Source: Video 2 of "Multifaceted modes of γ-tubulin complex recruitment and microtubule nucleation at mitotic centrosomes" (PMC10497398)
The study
The authors combine mutations in fly centrosome and γ-tubulin complex genes and image larval brain cells to test how γ-tubulin complexes are recruited to mitotic centrosomes and how microtubules form there.

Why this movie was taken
It shows one living cell in a semi-squashed third-instar larval brain, mutant for cnn (a centrosome scaffold protein), grip71 and grip163 (two γ-tubulin complex proteins), during a temperature shift; control cells were filmed separately. Single greyscale panel: Jupiter-mCherry, which marks microtubules. A centrosome marker, GFP-PACT, is in the flies but is not displayed. The caption says only one centrosome is present, at the spindle pole on the left. Z-stacks (500 nm steps) were taken every 6 s and shown as maximum projections. The printed clock runs from -216 s to 174 s; cooling from 20°C to 5°C begins at -186 s and warming back to 20°C at 0 s. Temperature changes move the glass, so focus was adjusted by hand. No scale bar is given.

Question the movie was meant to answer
How does the microtubule signal, at the centrosome and elsewhere in this mutant cell, behave as the temperature is changed?

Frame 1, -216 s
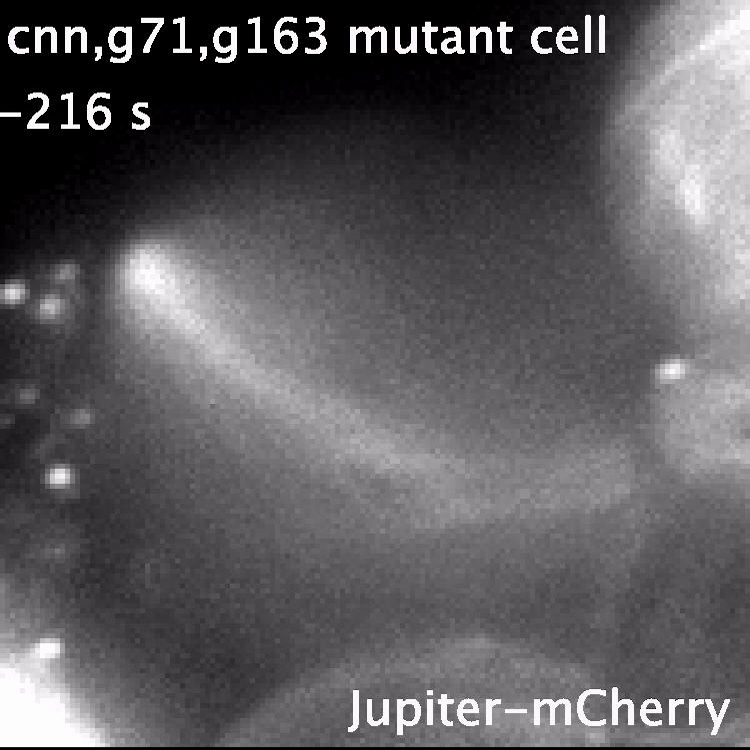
This dividing larval brain cell still has a spindle at 20°C, but it is strongly lopsided. Jupiter-mCherry binds along microtubules, so its brightness reports polymer density. Signal peaks at the pole holding the only centrosome, then continues as a tapering, bent bundle that fades into a broader, fainter band across the cell, with no comparably tight second focus. This fits a single organising centre, with the far side probably held together by microtubules made or bundled elsewhere. The surrounding haze is probably unbound Jupiter plus out-of-focus microtubules.

Normally, two centrosomes mature as mitosis begins: Cnn, working with Spd-2, builds a scaffold that gathers γ-tubulin ring complexes, the templates for new microtubules. Microtubules also arise around chromatin and from existing microtubules through augmin, to which Grip71 links γ-tubulin complexes. Grip163 is a component of the ring complex itself. Losing all three should severely limit γ-tubulin recruitment to centrosomes, yet microtubules remain concentrated here.

A steady picture cannot separate microtubules nucleated at the centrosome from ones captured there. Cooling should depolymerise the labile microtubules and free tubulin; rewarming then reveals where polymer returns first, and whether this centrosome can organise microtubules without its usual γ-tubulin machinery.

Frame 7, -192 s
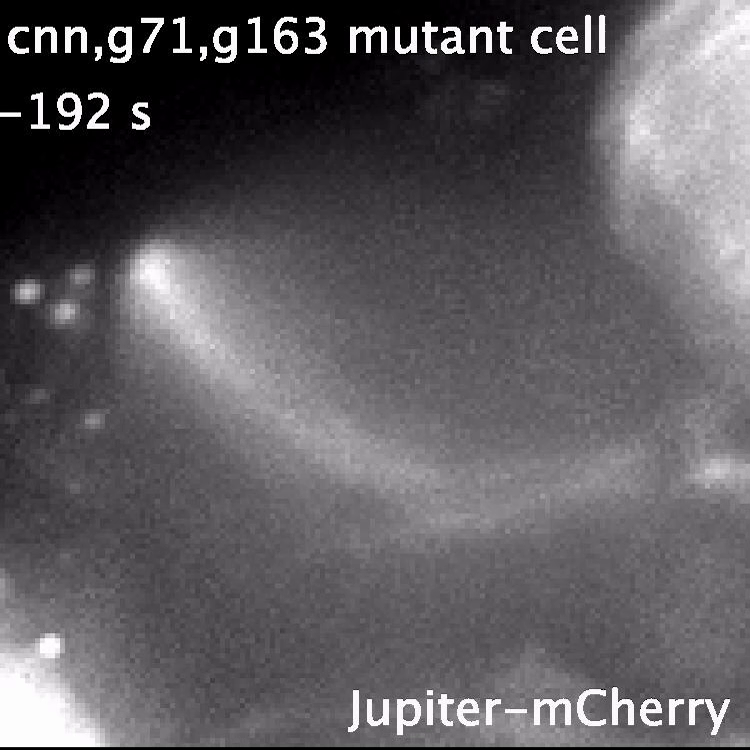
The mutant cell holds its lopsided spindle steady through the last stretch at 20°C, since cooling has not yet begun. Microtubules stay densest at the pole with the single centrosome, and the bent bundle still runs from it across the cell. The far arm now looks slightly narrower and more continuous with the main bundle. This may be some gathering of microtubules, but neighbouring cells change outline over the same seconds, so a shift in focus or in the soft tissue is just as likely.

Steady does not mean static. In other fly cells, most spindle tubulin exchanges within seconds to tens of seconds, as microtubules grow, collapse and are replaced. If that holds here, keeping this polymer for 24 s requires continuing supply, despite the impaired γ-tubulin recruitment. The stable pole also gives a baseline: a sustained loss of its signal after -186 s would point to cold-induced depolymerisation, provided focus holds.

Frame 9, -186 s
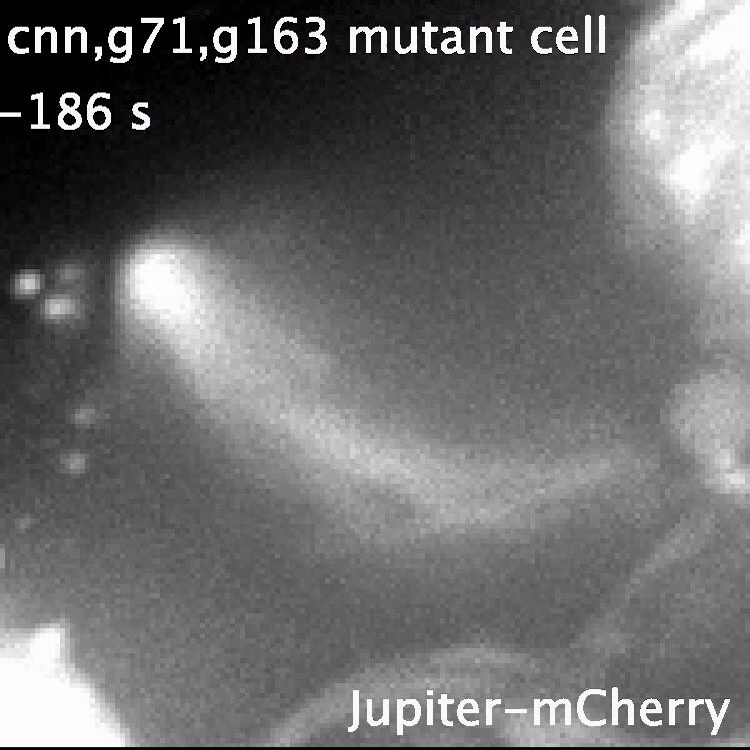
The mutant spindle is still assembled as cooling starts, with no sign yet of cold-induced microtubule loss. Jupiter-mCherry signal actually rises sharply at the centrosomal pole, and the bundle leading from it looks broader. Real polymer growth is an unlikely cause: neighbouring cells brighten in the same 6 s and fibres appear where none were visible, so the imaged volume has probably shifted as the glass responds to the temperature change.

The new view shows more of the spindle's organisation. Microtubules converge tightly on the centrosome, then spread into strands with a dimmer gap near the bend, before continuing into the fainter far arm. Chromosomes may occupy that gap, but they are unlabelled here.

The earlier pole intensity is therefore a weaker baseline than I suggested, because it depends on focus. Cold would destabilise microtubules by favouring tubulin loss over addition; convincing evidence would be progressive loss of the bundle while the pole stays in focus.

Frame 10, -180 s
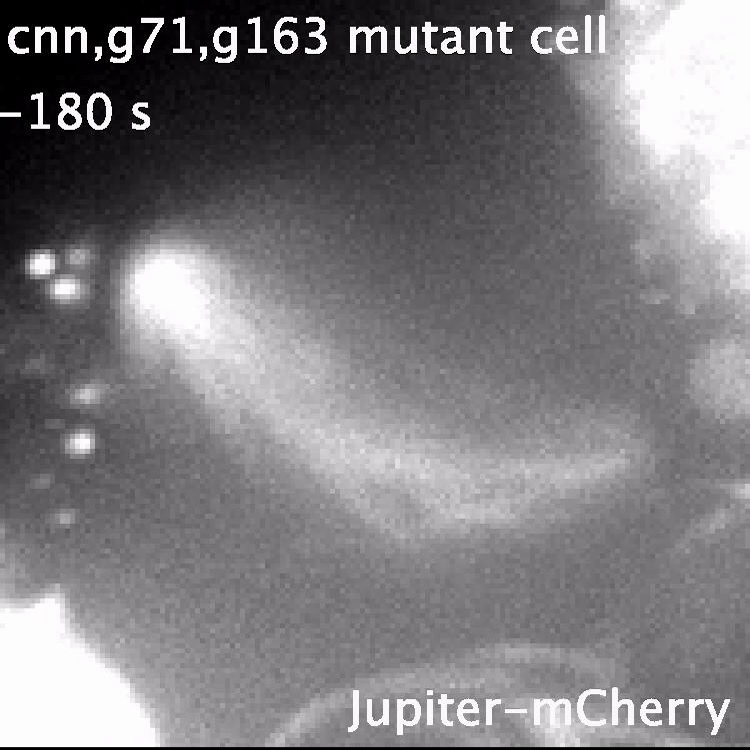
The mutant spindle survives the first 6 s of cooling, with no convincing microtubule loss. Its microtubules still converge on the single centrosome, and the bent bundle still reaches the far side of the cell. Either the cell has not yet cooled enough, or this polymer does not collapse immediately. Depolymerisation also needs time, because each microtubule must lose tubulin from its ends.

The haze around the spindle brightens by about 15 to 25%, as it would if shrinking microtubules released Jupiter into the cytoplasm. However, the bundle brightens too, and so do the neighbouring cells. The control cell in the study's own film also brightens together with its neighbours as its cooling starts. Cold therefore probably makes the fluorescent tag itself brighter, with some focus drift as puncta outside the spindle sharpen. The haze is not evidence of depolymerisation, and the core of the pole is now too bright on this display to reveal a small loss.

The far arm is now clearer: its strands run together beyond the bend and end without a bright focus. That supports the earlier reading of one dominant organising centre, with the acentrosomal side probably gathered by motors and crosslinkers.

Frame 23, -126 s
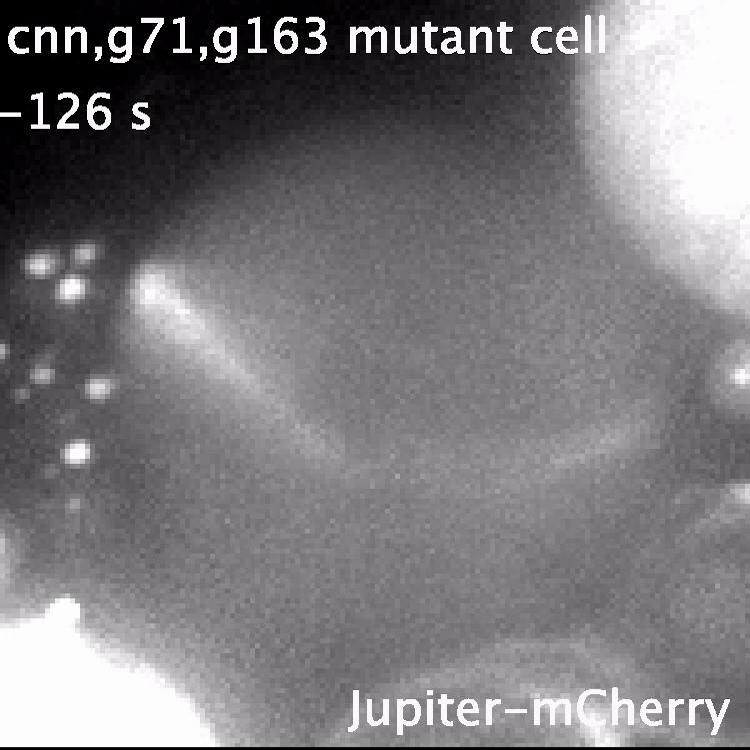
Cold is now dismantling the mutant spindle: over the minute since cooling began, its microtubules lose tubulin faster than they gain it. The finer outlying strands around the bend fade first, then the main bundle thins and the bright area at the centrosomal pole shrinks. By -126 s the polymer near the bend is down to about a fifth of its contrast at the start of cooling, leaving a narrow cone tapering from the centrosome and a faint remnant of the far arm. Puncta beside the pole stay sharp, so defocus alone cannot explain this loss. The cytoplasm also shows evenly as a rounded body, as released Jupiter would allow, though the brighter tag in the cold contributes.

The loss is gradual and uneven. The bundle next to the centrosome keeps about three quarters of its contrast, probably because microtubules are densest there and their minus ends may be anchored or capped, or because crosslinked bundles, perhaps kinetochore fibres, resist cold. Survival does not show that the centrosome nucleated them.

The study's control cell loses about half its brighter pole's signal within 20 s of cooling and about four fifths within 45 s. Polar microtubules in this mutant cell therefore seem unusually slow to collapse, which may mean that microtubules formed without normal γ-tubulin recruitment have different dynamics or protection. This compares only one cell of each kind.

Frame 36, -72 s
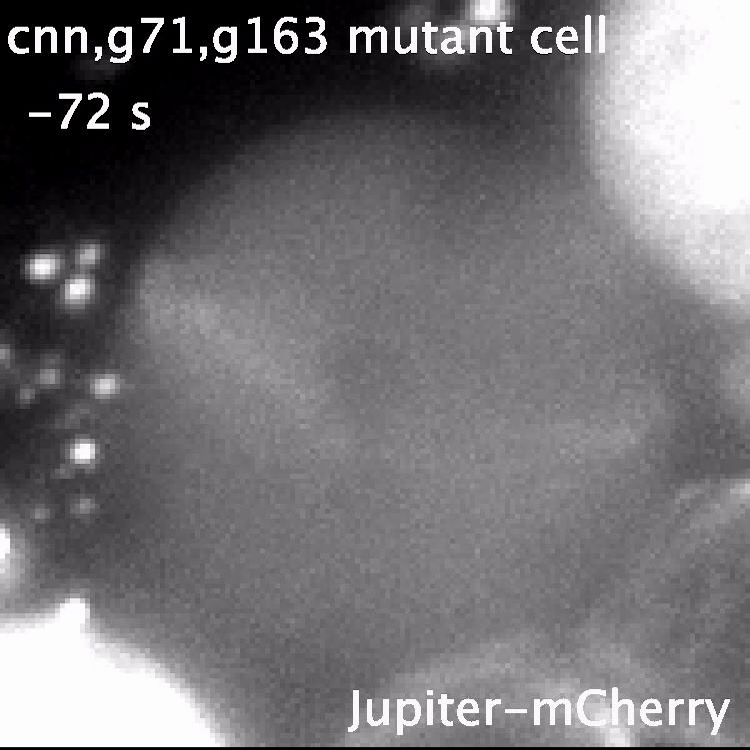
Cold has now dissolved most of the microtubule focus at the mutant centrosome. Its Jupiter peak falls gradually, mostly between about -120 and -90 s, and by -72 s the pole is barely brighter than the diffuse strip beside it. The cone also blurs during a brief loss of focus around -102 s, but the puncta by the pole are sharp again afterwards and the peak does not return, so the loss is real.

The far arm persists as a similarly faint trace. This corrects my earlier view that polymer lasts longest beside the centrosome: the pole probably just started with more. Centrosomal attachment therefore gives no obvious lasting protection from cold, while the remnants in both arms are perhaps crosslinked or kinetochore-bound microtubules.

Freed tubulin should now be plentiful for regrowth. With the pole nearly cleared, polymer reappearing there on warming would point more strongly to local nucleation, although short surviving stubs could still act as seeds.

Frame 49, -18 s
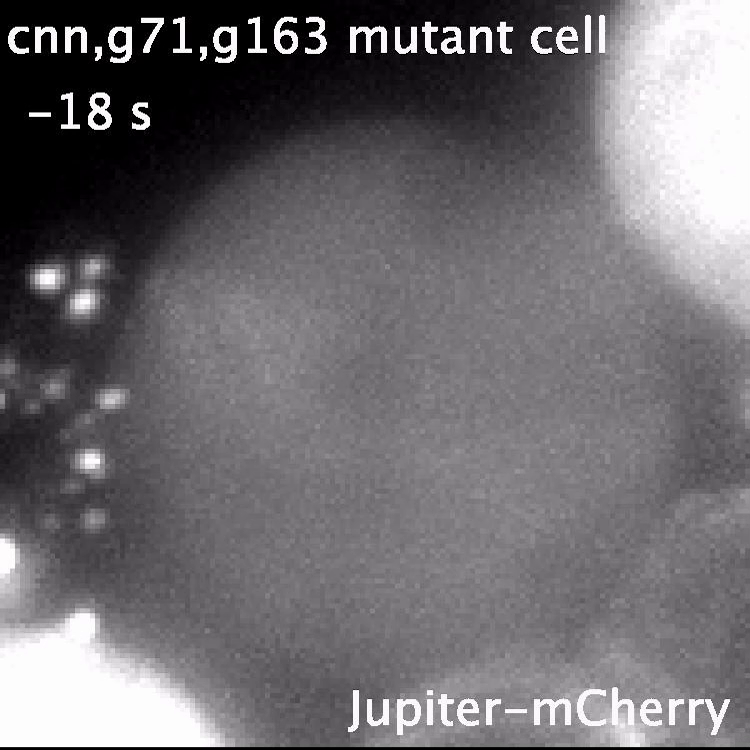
Prolonged cold now removes most of the remaining spindle polymer, leaving the mutant centrosome without a distinct microtubule focus. The strip beside the pole fades gradually into a broad haze. The far arm survives as a thin streak until about -36 s, then weakens to roughly a third of its -54 s contrast by -18 s, although a faint trace still runs from near the bend to the far edge of the cell. Some puncta outside the cell dim around -36 to -24 s, suggesting a focus wobble, but they are crisp again at -18 s and the bright fibres do not return.

The far arm is therefore the slowest part of the spindle to dissolve, and it is not fully cleared. Its late survival probably reflects crosslinked or kinetochore-bound microtubules, which resist cold better in many cells. The soft haze on the centrosomal side may be unbound Jupiter retained in the former spindle region, or short microtubules too sparse to resolve.

The starting point for warming is now cleaner at the pole: a focus reappearing there would mean new assembly, although undetected stubs could still seed it. Regrowth in the far arm would be harder to interpret, because remnants there could simply be extended.

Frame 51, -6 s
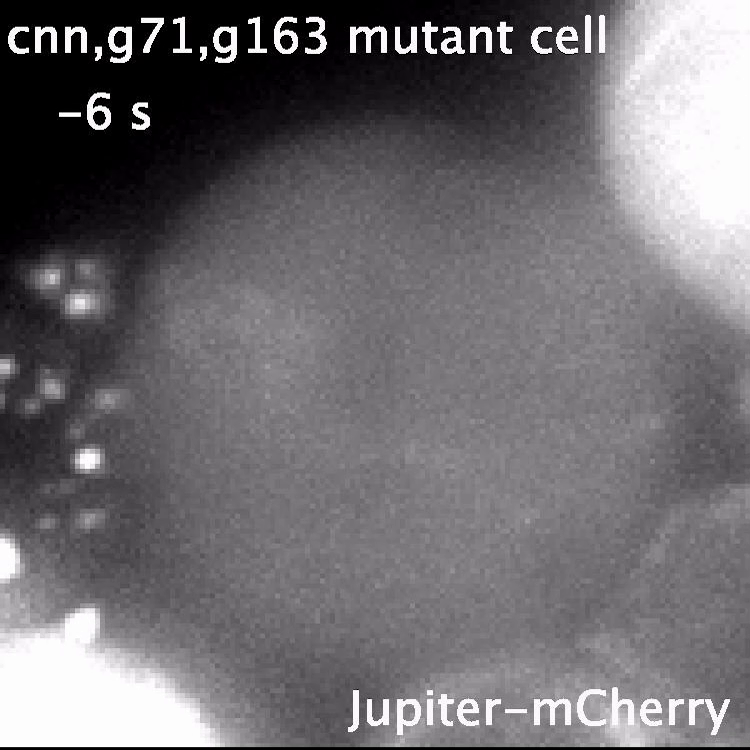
The mutant cell stays close to its cold-depolymerised endpoint, with no new microtubule focus at the centrosome. A faint trace of the far arm persists, together with a weak fleck near the bend that sits in the same place at -12 and -6 s. These are probably the last surviving stubs of the old spindle rather than regrowth, since the cell is still cold and they lie along the earlier fibre. Puncta outside the cell change brightness relative to one another, so the focal plane has moved slightly.

The broad haze inside the centrosomal side persists. Freely diffusing Jupiter should even out across a cell this size within seconds to tens of seconds, so something probably retains it: short microtubules, or soluble protein held in the former spindle region. In other fly cells, membranes around the spindle keep tubulin enriched there, though this movie cannot show them.

At 5°C, any nucleating sites still present cannot sustain visible polymer, so the empty pole does not mean the centrosome has lost its nucleating ability. Warming is the test of that.

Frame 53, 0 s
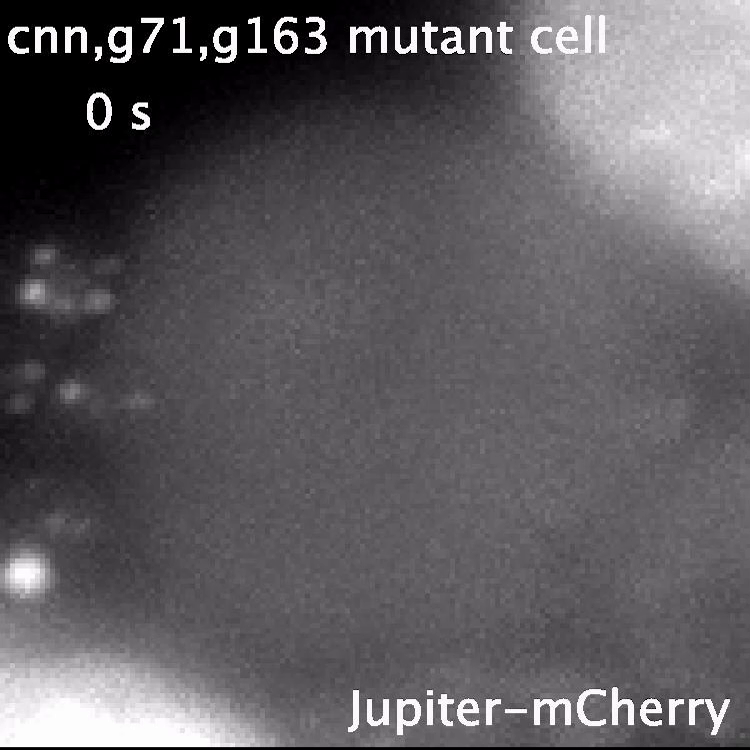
The mutant cell enters warming with no visible spindle: neither the centrosomal pole nor the former far arm shows a microtubule focus or fibre at 0 s. The cytoplasm is about a fifth dimmer, and so are the neighbours, so this does not mean more polymer was lost. Control cytoplasm and some of its neighbours also dim at this switch and further over the next seconds, as a fluorescent tag that dims on warming would do. The outside puncta rearrange in the same 6 s, so the imaged plane has jumped as well. That jump could hide the faint far-arm trace seen at -6 s, and the haze on the centrosomal side is also lost from view, leaving the idea that something retains Jupiter there unresolved.

Warming should soon favour tubulin addition again, drawing on the pool freed by cold. Starting a new microtubule is harder than extending one, so regrowth needs a template, a surviving stub or a local concentration of assembly factors. The far arm may still have stubs. With γ-tubulin recruitment impaired, the centrosome might rely on tubulin-binding proteins such as Msps, the fly XMAP215 polymerase, which promotes microtubule assembly in other systems. With focus disturbed now, the exact onset of regrowth may be hard to time.

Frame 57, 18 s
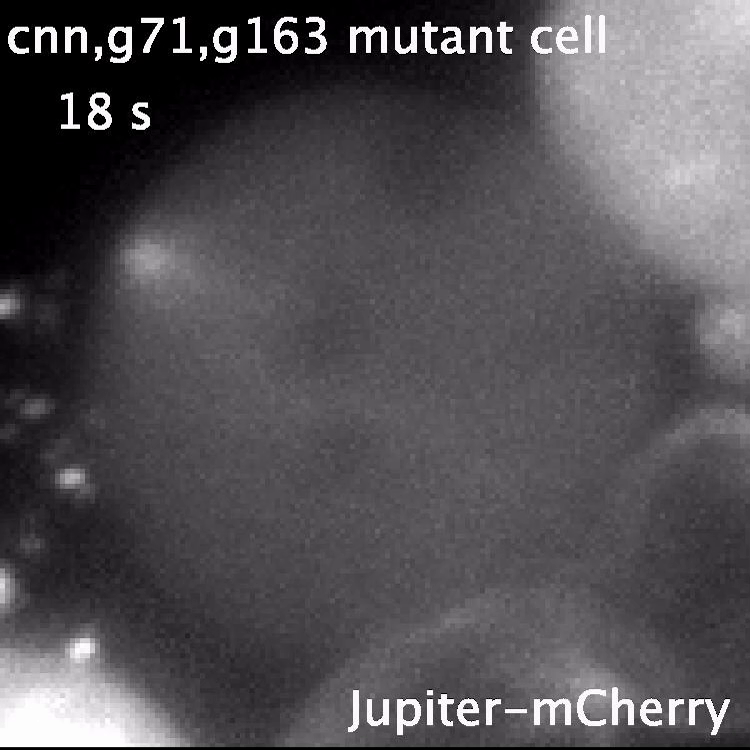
The mutant centrosome starts rebuilding microtubules within 12 s of warming. A compact Jupiter focus appears at the pole by 12 s, and by 18 s it is brighter, with a faint fan reaching toward the cell interior. A weak curved strand also appears near the bend by 18 s, next to the dim central region and not clearly joined to the fan; no second focus has formed. Focus was poor at 0 and 6 s and then recovered, so the exact onset is hidden. Refocusing alone is an unlikely explanation for the pole, because it had no such focus at -18 s, when the outside puncta were sharp.

Polymer returning most strongly here argues against the centrosome merely capturing microtubules made elsewhere. It probably concentrates something that starts or extends them. In fly embryos lacking Cnn, Msps still gathers at centrosomes at normal levels, while γ-tubulin is reduced but not absent (PMC11804907). Both Msps, perhaps with its partner TACC, and residual γ-tubulin complexes are therefore plausible here, and surviving stubs remain possible.

The strand near the bend lies close to where faint polymer outlasted the cold, so it probably extends surviving stubs, although new assembly around unlabelled chromosomes could also make it.

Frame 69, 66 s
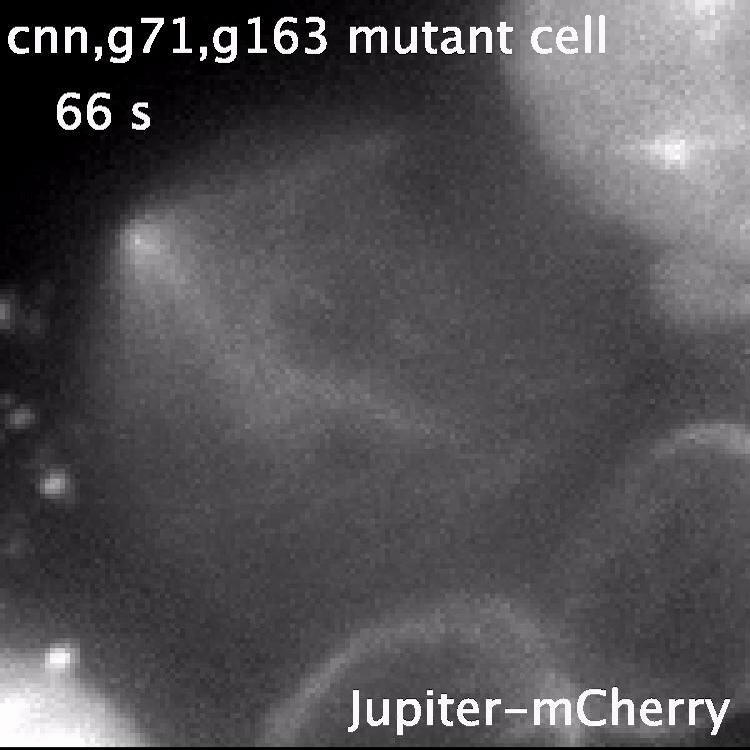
The mutant cell now rebuilds a lopsided spindle, with the centrosome in the lead and a second source of polymer along the old spindle path. The polar focus is compact by 24 s and brightens little after that, settling at roughly half of its pre-cooling excess over the cytoplasm. In the study's control cell, both centrosomes are bright by 6 s of warming and exceed their pre-cooling level by 18 s. This mutant centrosome therefore assembles microtubules promptly but weakly, as expected if few nucleation sites remain.

The fan from the pole lengthens and joins the strand near the bend by about 30 s. A thin streak is visible near the far edge at 30 to 36 s, before the band from the pole clearly reaches it, and by 60 to 66 s the main band extends farther past the bend. Polymer on the far side thus does not all arrive from the pole. Because a faint trace lay there late in the cold, extension of surviving stubs is the simplest explanation; augmin-independent assembly around chromosomes is another, since Grip71 is missing.

From about 30 s, the centrosome also extends a faint fibre along the cell edge, clearer by 60 to 66 s. This is probably an astral microtubule or small bundle, showing that the pole organises polymer beyond the spindle. Shifting focus makes fine brightness comparisons unreliable.

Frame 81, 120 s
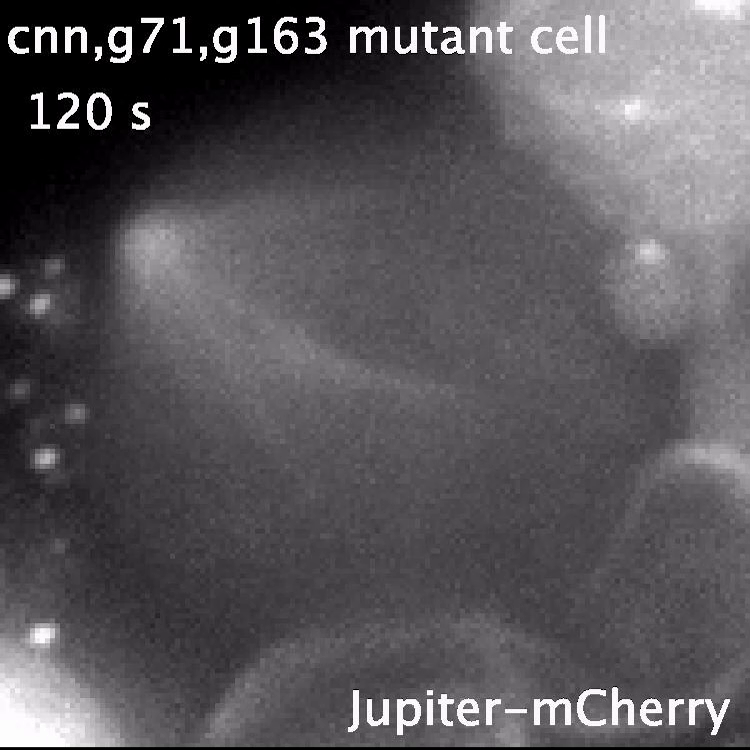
The mutant cell keeps its regrown, single-pole spindle, and polymer continues to build up along the main bundle rather than at the pole. Around 84 to 90 s, microtubule strands spread past the bend and border a dimmer gap, recalling the arrangement before full cooling and perhaps wrapping around unlabelled chromosomes. By 102 to 108 s the main bundle is clearer and a faint strand extends farther across the cell, still without a second focus. Between 72 and 120 s the bundle's contrast rises by roughly a third to a half, while the polar focus barely changes. The fibre along the cell edge persists at every step through 120 s, with its angle shifting, so astral organisation is sustained.

The steady pole suggests that the centrosome's output has reached its limit, while microtubules accumulate along the bundle by elongation and by motors and crosslinkers gathering them. Assembly must also replace those that shrink.

At 120 s the pole looks slightly broader and the far strands are fainter, but the main bundle stays sharp. A small focus change is more likely than loss of polymer.

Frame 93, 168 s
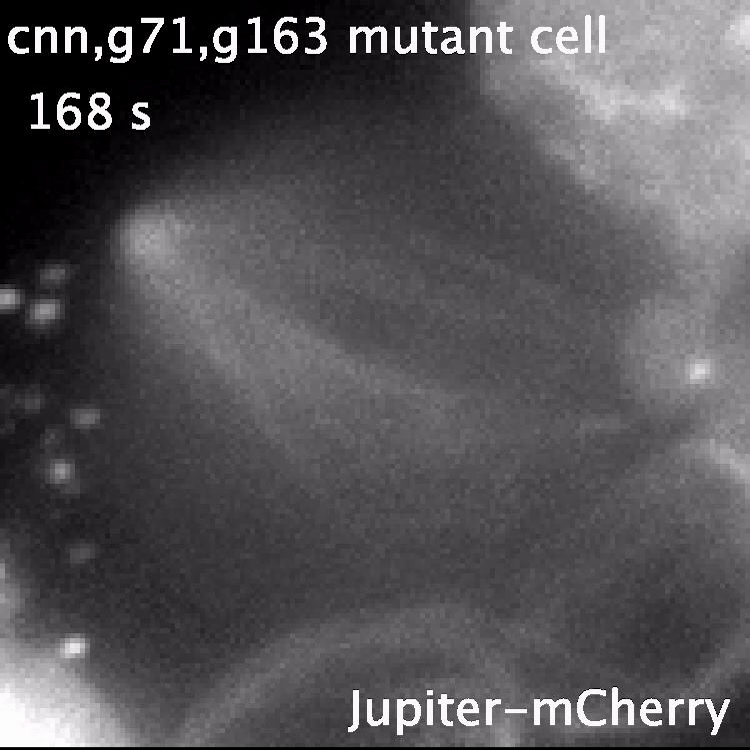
The mutant cell broadens its regrown spindle while the single centrosome remains its only tight focus. From 132 s a second, fainter strand becomes clear on the other side of the dim central gap, and by 150 to 162 s it can be followed farther across the cell. The main bundle fans wider, showing separate strands at 138 s and again at 162 to 168 s, and a faint far-arm fibre reaches toward the opposite edge. Microtubules now seem to flank the gap, perhaps around unlabelled chromosomes, though focus could contribute to this view.

The pole does not brighten to match, so the later gains lie mainly in the spindle body. Elongation, chromatin-associated assembly and sorting by motors could all contribute. The bright spot wandering in the small round body at the far edge is probably not a second pole, because strands do not clearly converge on it.

The fibre along the cell edge brightens from 126 s, is clearest at 138 s, then weakens and is barely detectable by 162 to 168 s. A dynamic astral bundle that grows and then shrinks would do this. Focus also shifts at 138 s, so the height of the peak is uncertain, but the fading is gradual over the next 24 s.

